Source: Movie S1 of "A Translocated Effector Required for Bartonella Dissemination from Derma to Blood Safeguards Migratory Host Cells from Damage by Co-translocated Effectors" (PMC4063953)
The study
The authors infect cultured human umbilical vein endothelial cells (HUVECs) with Bartonella henselae, a bacterium that uses a type IV secretion system to inject a set of effector proteins (Beps) into host cells. They compare bacterial strains lacking or re-expressing particular Beps to learn what individual effectors do in the host cell.

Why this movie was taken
It compares two infections side by side. Left ("Bhe dbepDEF"): a mutant lacking the genes for BepD, BepE and BepF. Right ("Bhe dbepDEF-pbepE"): the same mutant carrying a plasmid that expresses BepE. The HUVECs express LifeAct-mCherry, which labels filamentous actin, shown in grey scale; the bacteria carry no stated label. Widefield automated live imaging, 20x according to the methods. The printed clock runs from 08:30 (read as hours:minutes) to 002:14:40 (read as days:hours:minutes), about 54 h; the methods say imaging began after about 8 h of infection. A scale bar is at lower right; its length is not stated for this movie.

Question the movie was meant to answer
How do the shape, actin and movement of infected endothelial cells change over time, and does this differ between the two bacterial strains?

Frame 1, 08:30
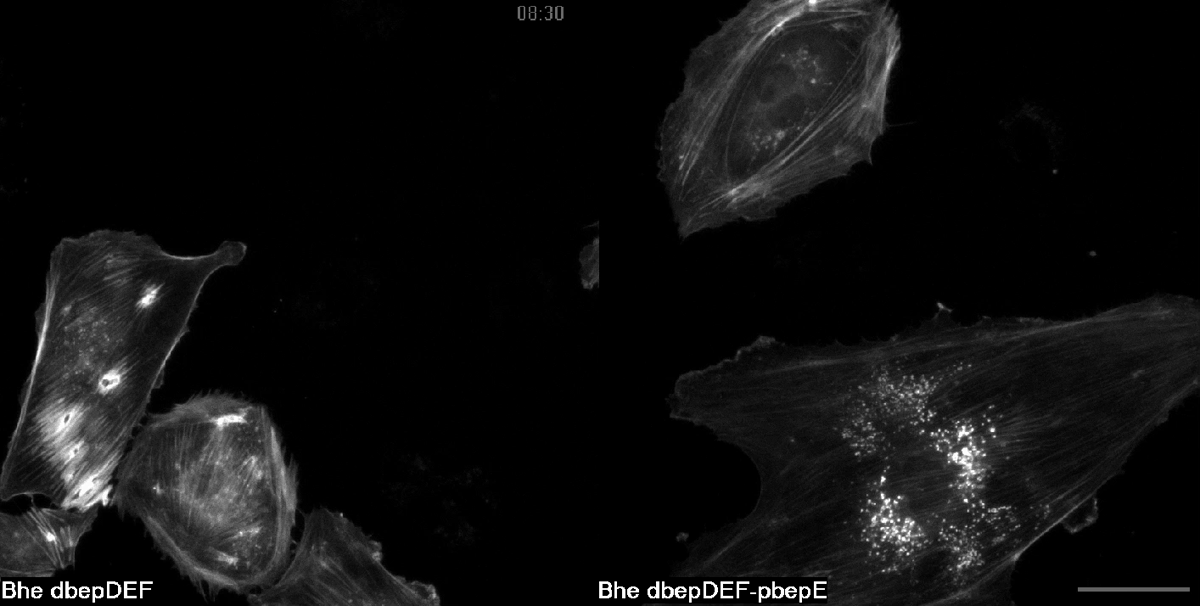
Endothelial cells keep their shape and move by balancing actin-driven protrusion at the front against adhesion and myosin contraction, which must release and pull in the rear. *Bartonella henselae* taps into this machinery by injecting Beps through its type IV secretion system. In other work, some of these effectors rearrange actin so that bacterial clumps are engulfed in large structures called invasomes. Both strains here lack BepD and BepF, so the comparison asks what restoring BepE does while the remaining Beps act on the cell.

About 8.5 h into infection, cells on both sides are spread, attached and intact, with LifeAct marking parallel stress fibres and cortical bundles. In the mutant infection, one elongated cell has built several dense actin patches, some ringing a dark core and merging with stress fibres. These are probably actin gathering around bacterial clumps, but the bacteria are unlabelled. Its concave edges and short, blunt-tipped corner extension suggest a cortex under tension between adhesions.

With BepE, one cell carries thick peripheral bundles, while a much larger one has fine fibres and bright central puncta, possibly reporter in endosomes or lysosomes rather than filaments. With so few cells, these differences cannot yet be credited to BepE, and one frame cannot show movement.

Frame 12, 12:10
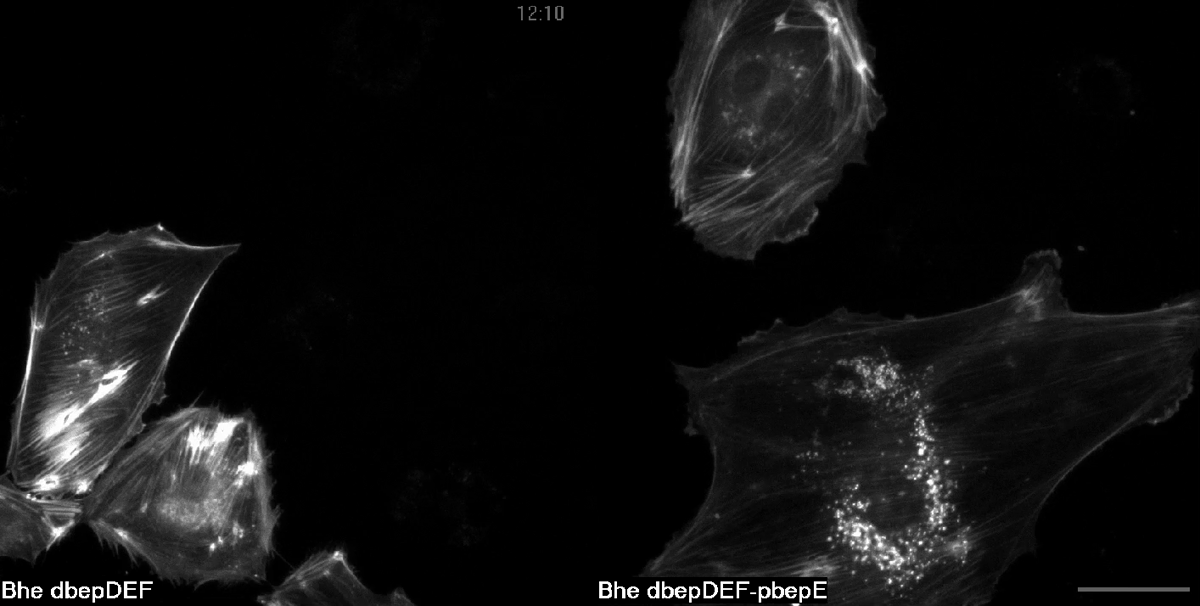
In the mutant infection, the two largest cells concentrate actin into fewer, stronger foci while their outlines change little. In the elongated cell, the central dark-cored patch stretches along the stress fibres and, by about 11:30, joins its neighbour in one thick cable, while the patch nearest the pointed corner thins. Its rounder neighbour turns a single actin bar into a row of dense foci with fibres running inward. Contraction along stress fibres probably draws these sites together. If they are invasomes, BepG is a candidate driver, since in other work it can promote them without BepF (PMC3197191). The elongated cell's corner stays put but sharpens as its blunt tip disappears, suggesting a held adhesion without protrusion. A third cell, touching the rounder one at first, pulls its margin back from it by roughly 15–20 µm and leaves only a thin fibre across the gap, so retraction works in this infection.

With BepE, the edges remodel more. The smaller cell replaces a pointed end with a broad lamella, and the giant cell fills in a concave edge and pushes out a new protrusion from about 10:50. Its puncta regroup into an arc, favouring vesicles over filaments.

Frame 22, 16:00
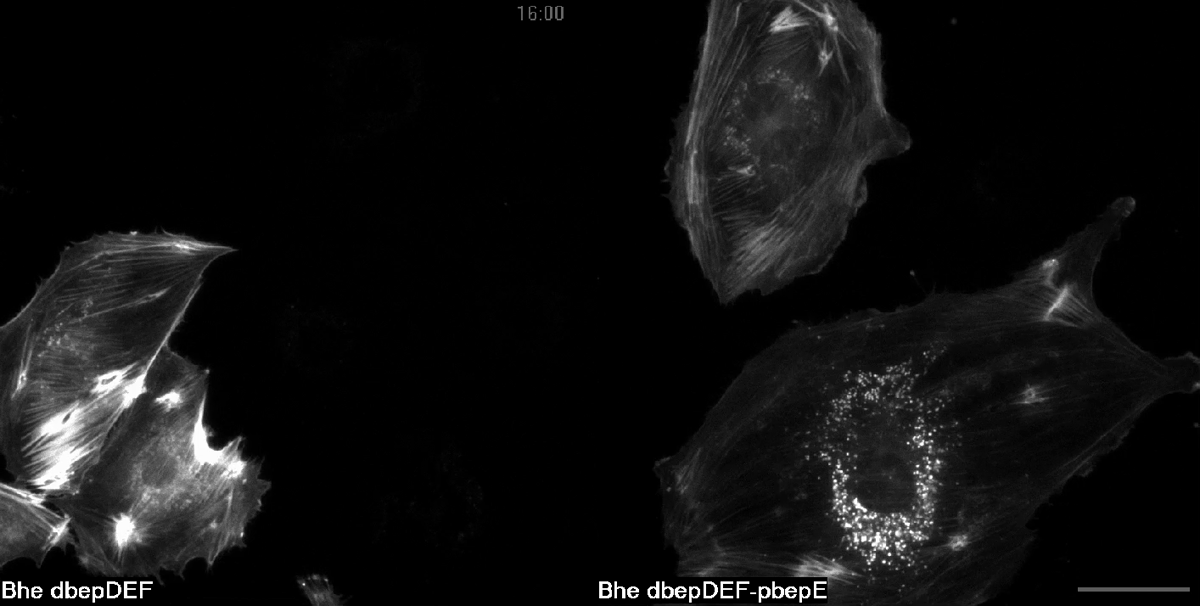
In the mutant infection, the rounder cell's actin foci now appear to deform its edge. The foci fuse into one dense mass just behind the free margin by about 15:00. Between 15:20 and 16:00 the margin there caves into a deep notch lined by this actin, while flanking edges stay spread. Such fast, local collapse suggests myosin contraction pulling the cortex in after adhesions gave way, though loss of protrusion could contribute. A separate focus, visible from 13:00, grows into a star with radiating fibres, so new sites are still assembling. The elongated cell spreads along its outer side but keeps its pointed corner, so mutant-infected cells can still protrude.

With BepE, the giant cell rounds out its concave side and narrows its broad opposite end to a taper, while its newer protrusion lengthens around a strong actin bundle at its base. Its puncta now encircle a dark area, probably the nucleus, further supporting perinuclear vesicles. The smaller cell draws its lamella to a point and protrudes sideways. Both infections therefore retain protrusion and retraction.

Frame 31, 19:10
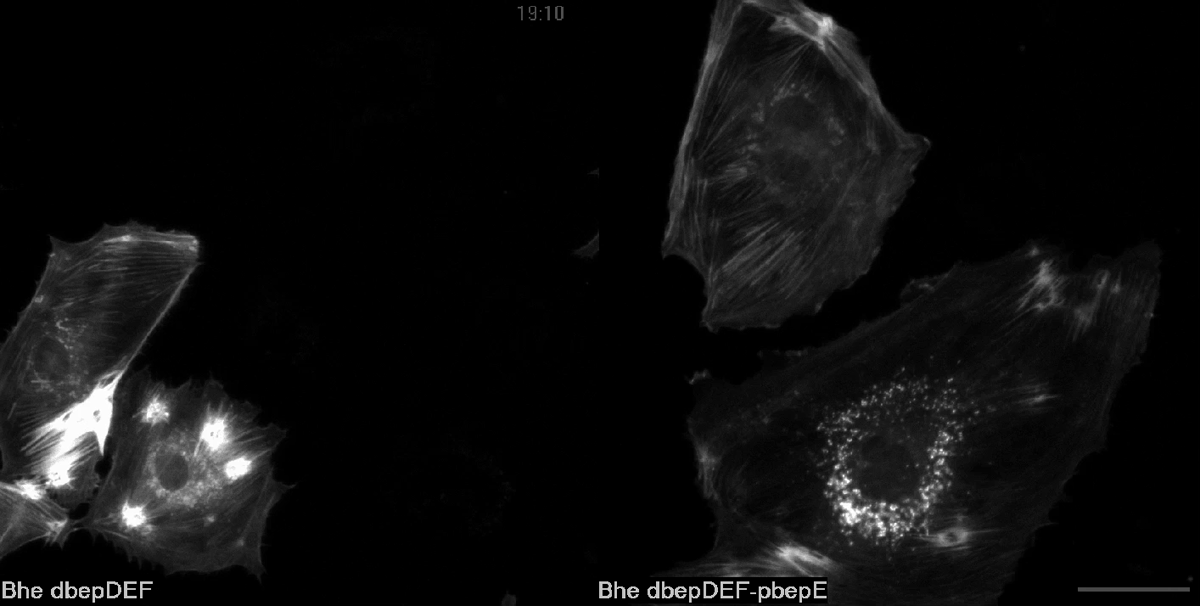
In the mutant infection, the rounder cell reverses its collapse: the notch persists at 16:20, but by 17:10 the margin has spread back over it. The actin mass resolves into separate foci, and by 18:10 four star-shaped foci stand inside the cell. The earlier "fusion" was therefore probably crowding by contraction, and the adhesion loss was local and repairable. The elongated neighbour gathers its foci into one dense wedge; after 17:50 its pointed corner blunts and withdraws, so that held adhesion has released. A gap opens between the two cells, probably as their contact yields to tension, leaving thin strands to a third cell.

With BepE, the giant cell switches direction. Its taper retracts quickly between 16:20 and 17:10, the neighbouring protrusion broadens into a lamella, and the far end pulls in by 19:10. This looks like coupled protrusion and rear release. A small actin ring near its perinuclear puncta may surround bacteria. Retraction still works in both infections.

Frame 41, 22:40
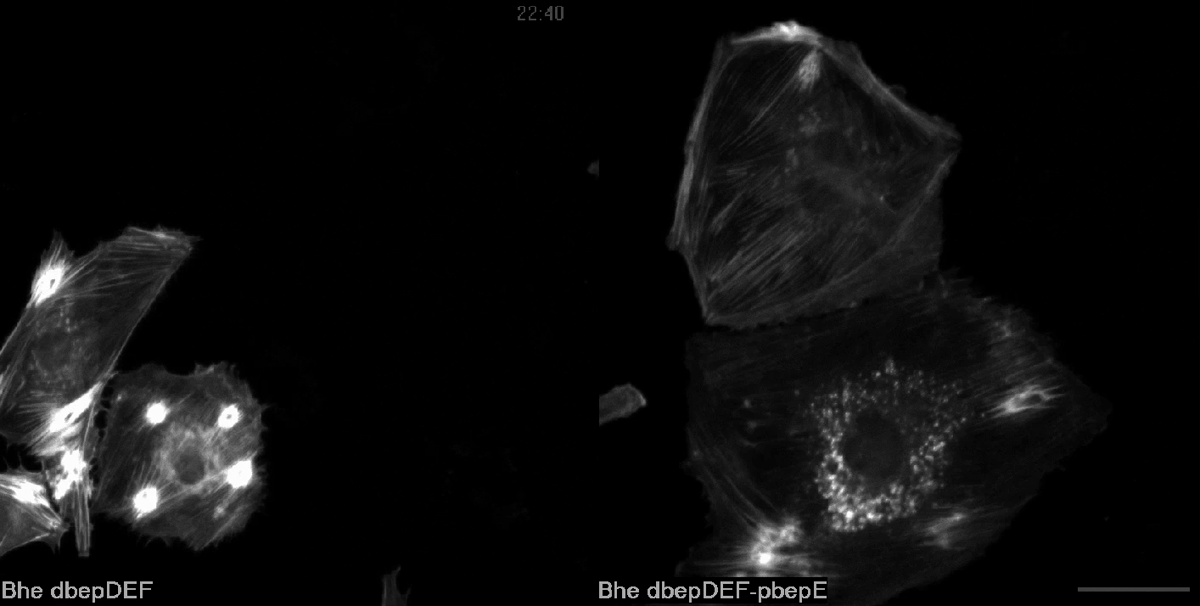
In the mutant infection, actin foci mature into compact sites while the cells carrying them lose polarity or stretch. The rounder cell withdraws its rear corner between 20:10 and 21:00 and ends nearly round, its four foci spaced about the nucleus and several showing dark cores. Stress fibres link two of them around 21:00, so the foci probably act as contractile anchors that share tension. The elongated cell builds a new focus from a speck at 19:50 to a large dark-cored patch. Beyond its actin wedge, a narrow process appears by 21:00, then thins and fills with parallel fibres. As the cell body barely moves, this looks more like outgrowth than a stretched tail. The gap beside it reopens by 21:40 and largely closes again, so contact is repeatedly broken and remade.

With BepE, the giant cell draws in its far corner and advances a broad margin to meet its neighbour. Its earlier actin ring fades, but another forms near the opposite margin, so BepE does not prevent invasome-like actin.

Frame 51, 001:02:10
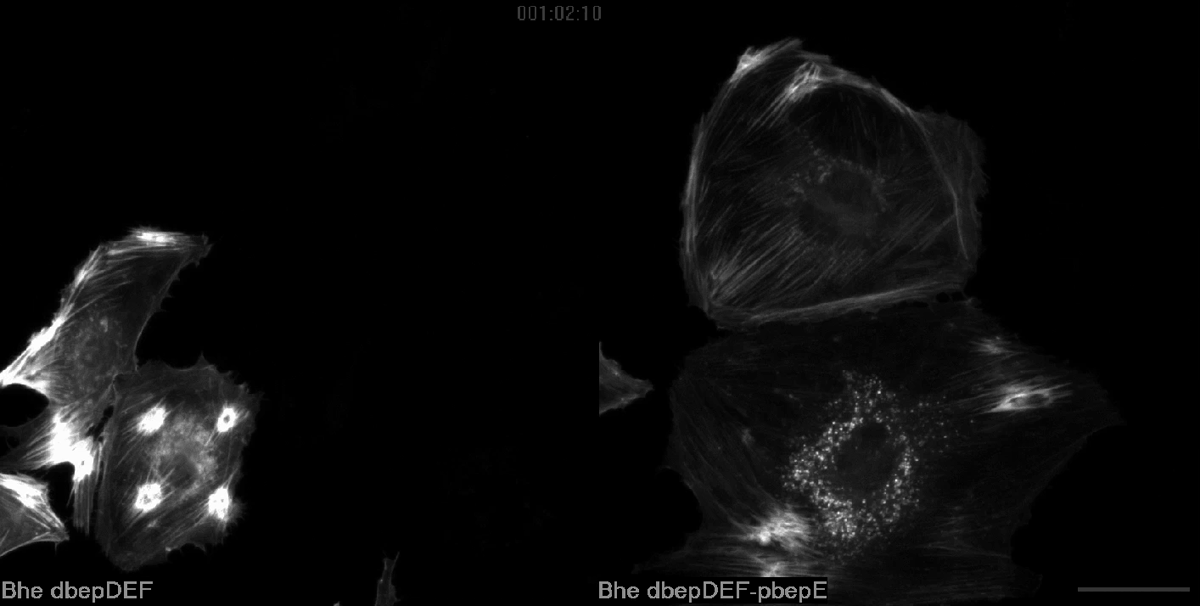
In the mutant infection, the elongated cell now loses ground to its own contractile actin. Its outer focus sits behind a small protrusion until 23:40. By 00:30 on the second day that protrusion has withdrawn and the actin lies as a dense band along a concave margin. Between 01:30 and 02:10 a gap opens between the cell body and the actin wedge, edged by concave arcs, while the wedge condenses. This speed suggests adhesions giving way under myosin tension, with the remaining anchored sites holding the cell stretched. The rounder cell instead keeps three of its four foci within about 5 µm of their places, while the fourth, at its outer lower margin, travels roughly 15 µm as that edge reshapes. All stay dense and most show dark cores, and the outline becomes squarer, as if the foci brace the cortex. It still spreads along its neighbour.

With BepE, the giant cell's lower margin hollows modestly while its pointed corner and marginal actin ring persist. Its neighbour extends a thin lamella beyond a peripheral actin arc from about 01:10, so protrusion proceeds despite strong bundles. Neither BepE cell shows a comparable sudden gap.

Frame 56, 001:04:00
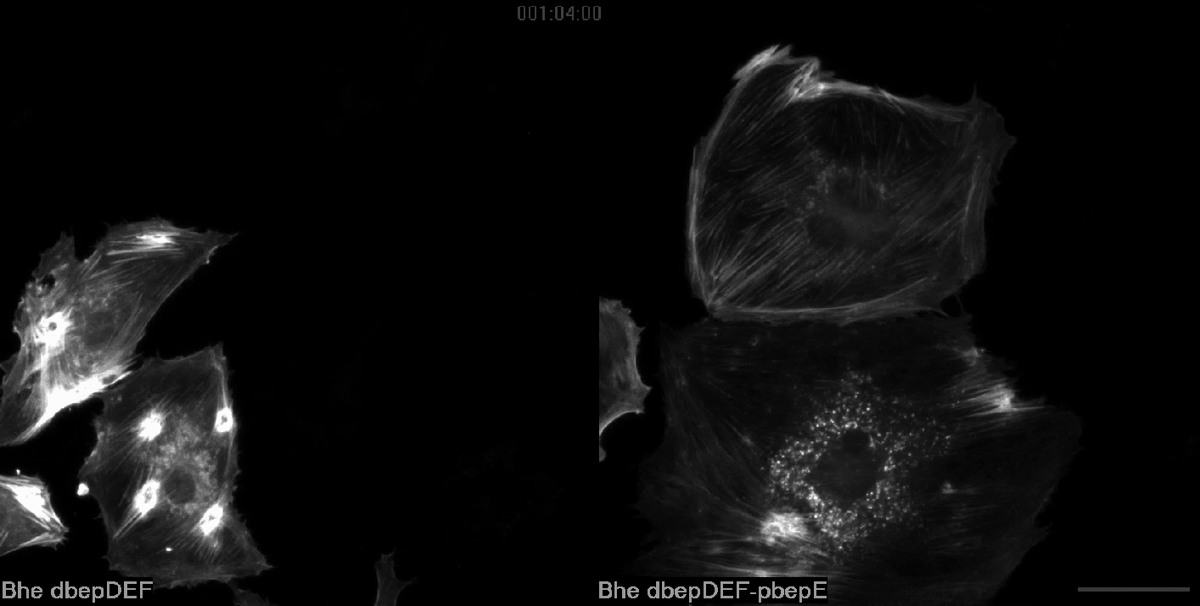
In the mutant infection, the elongated cell finally frees its stretched anchors, but one comes away by tearing. Its outer attachment releases by 02:30, letting the actin band there recoil into a compact focus. The process beyond the wedge thins to a tail by 02:50. By 03:10 the wedge has pulled back to the cell body, leaving a bright remnant where the tail tip was and still there at 04:00. Contraction probably exceeded the tail's strength before its last adhesion let go, so that process ended as a tail, whatever its origin. Relieved of tension, the cell body fills the gap and spreads ruffled lamellae past its dark-cored focus. The rounder cell keeps four foci while drawing out two corners, one along a new actin cable.

With BepE, the giant cell's pointed corner shortens without visible remnants and its marginal ring narrows to a streak, while the upper cell's lamella advances as its actin arc gives way to bundles nearer the new edge. One torn tail cannot yet establish a strain difference.

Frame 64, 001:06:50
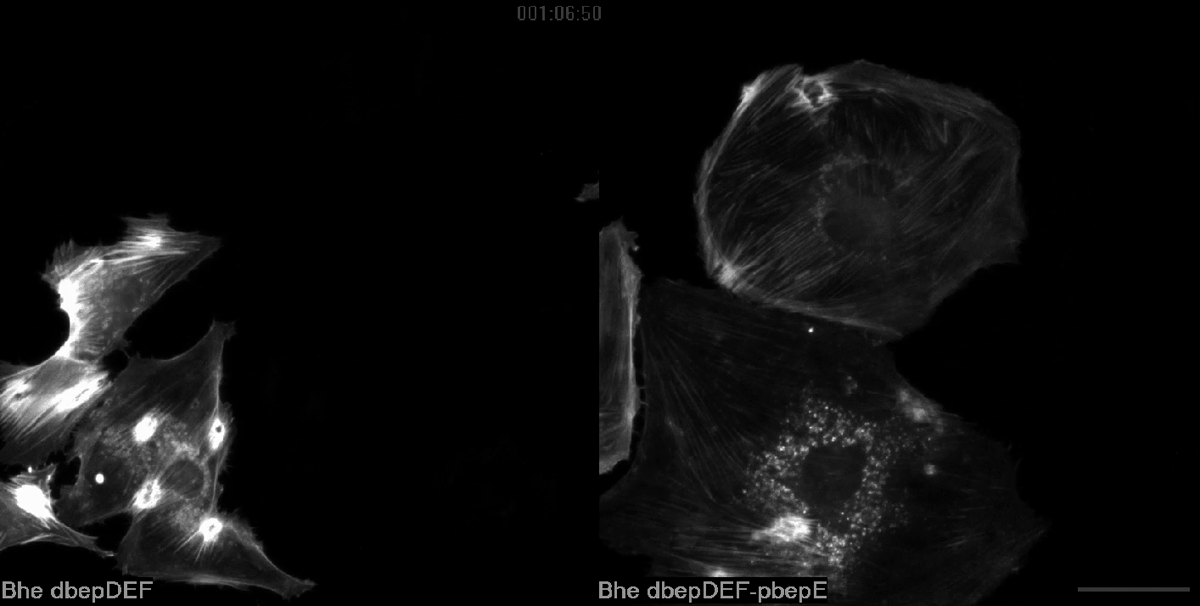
In the mutant infection, the elongated cell's actin sites gather inward and then its flank collapses, so tension again outpaces adhesion. Its ruffled outer margin withdraws by 05:10 as foci cluster behind it. Between 05:50 and 06:30 the margin caves in abruptly, leaving an actin-lined arc and a narrow bridge between two anchored lobes. Myosin contraction after local adhesion loss probably explains this, although the lower lobe could be a second, overlapping cell. The rounder cell stays adherent and keeps its four foci, spreading past the bright torn-tail remnant, which now lies within its outline, engulfed or merely covered. A notch opens in its free edge and points at the lower central focus, dividing an upper lobe from a spreading lower one. Only one nucleus-like oval is visible in both together, so they probably belong to one cell held in at that focus.

With BepE, the upper cell loses its side bundles and spreads into a rounder outline, while a dark-cored actin ring becomes clear near its top margin. The giant cell disperses its marginal streak as that edge hollows gradually, but keeps the actin patch beside its puncta. BepE cells thus still remodel smoothly around invasome-like actin.

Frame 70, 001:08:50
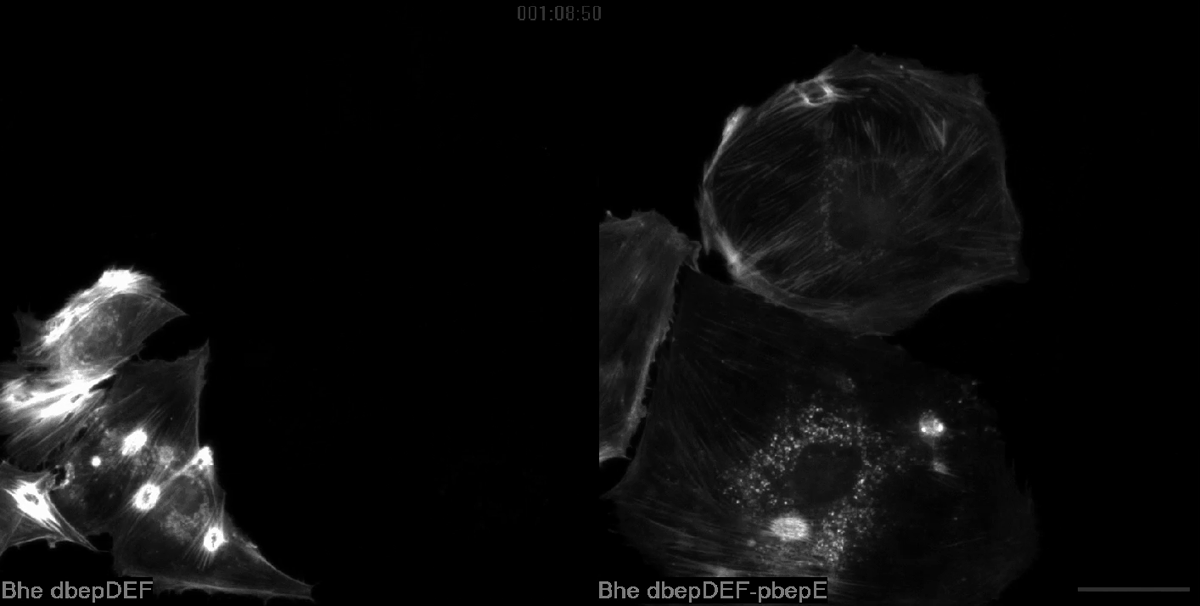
In the mutant infection, the elongated cell first repairs its caved flank, then frees its far end only after prolonged stretching. A lamella fills the actin-lined hollow by 08:10, while the opposite end narrows to a stalk behind a fan-shaped tip still attached. The stalk thins by 08:30; by 08:50 it is gone and actin caps the rounded end. Contraction probably outpaced adhesion turnover until the last contact let go, this time without an obvious remnant. A nucleus-like dark oval is clear in this body but not in the fibre-rich lobe below. Small slits show between them, yet they never separate, so the frames do not settle whether that lobe is part of this cell or a neighbour beneath it. In the rounder cell, the marginal focus loses its ring shape as a fibre links it to a central focus. The tail remnant moves closer to the upper focus, favouring uptake.

With BepE, the giant cell spreads across its hollow margin, and the actin behind it flares at 08:10 and compacts into a new focus. Its left neighbour also spreads, so invasome-like assembly again accompanies smooth protrusion.

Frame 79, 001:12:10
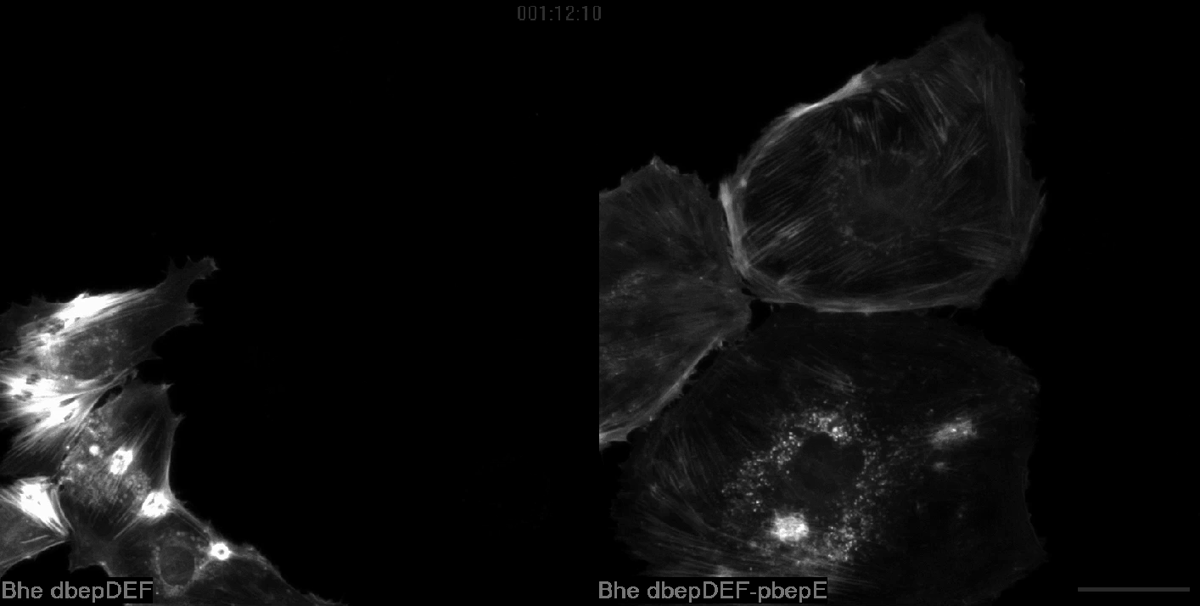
In the mutant infection, the rounder cell shifts its nucleus about 30 µm toward the lowest actin focus, which itself moves only about 5 µm. The dark oval, ringed by puncta, slides away from the upper and central foci and leaves a field of vesicle-like grains behind them. Only one nucleus is visible in the whole outline, so this is probably one cell moving its body past actin sites that lag, although an overlapping neighbour cannot be excluded. As the body moves off, the shrinking marginal focus is drawn against the central one, joins it as a bar by 11:10, and is one compact mass at 12:10. The cell's margin is pulled concave toward that site, and its pointed corner retracts after 10:50, without a long tail. The recently freed upper cell turns its opposite tip into a forked lamella behind parallel bundles, so it can still polarize.

With BepE, the upper cell's dark-cored ring flattens into a marginal cable by 10:50 while a broad protrusion grows beside it. The giant cell spreads toward it but yields its upper corner as the left neighbour fans out. Its newer focus loosens, whereas the perinuclear patch persists.

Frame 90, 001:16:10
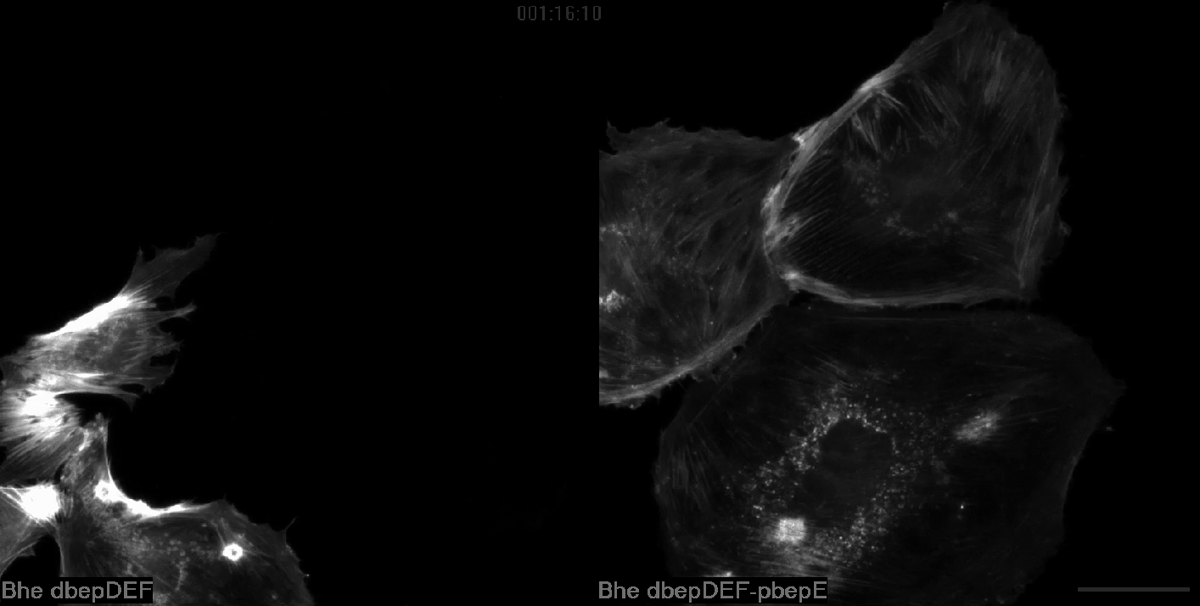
In the mutant infection, two cells contract hard against anchored sites. The upper cell pulls in its rear: its actin-rich margin hollows by 13:30, leaves two pointed tails by 15:10, and by 16:10 both have gone without obvious remnants, replaced by a thick actin cable. Its leading tip barely advances, while lamellae on its lower flank become pointed processes, so it retracts more than it travels. The rounder cell spreads between its merged and lowest foci by 14:10 as its upper corner narrows, but after 15:10 that margin collapses into an actin-lined arc. The merged focus is drawn out along the arc, and the upper focus slides to the margin and joins its end by 16:10, probably pulled by myosin tension after adhesions released. The lowest focus hardly shifts while a lamella spreads beyond it. The tail remnant breaks into puncta by 13:30 and then fades, consistent with digestion after uptake.

With BepE, the giant cell extends a pointed corner while its opposite margin withdraws smoothly, and the upper cell yields ground as the left neighbour advances. The giant cell's actin patches persist, so retraction proceeds alongside them without visible tails.

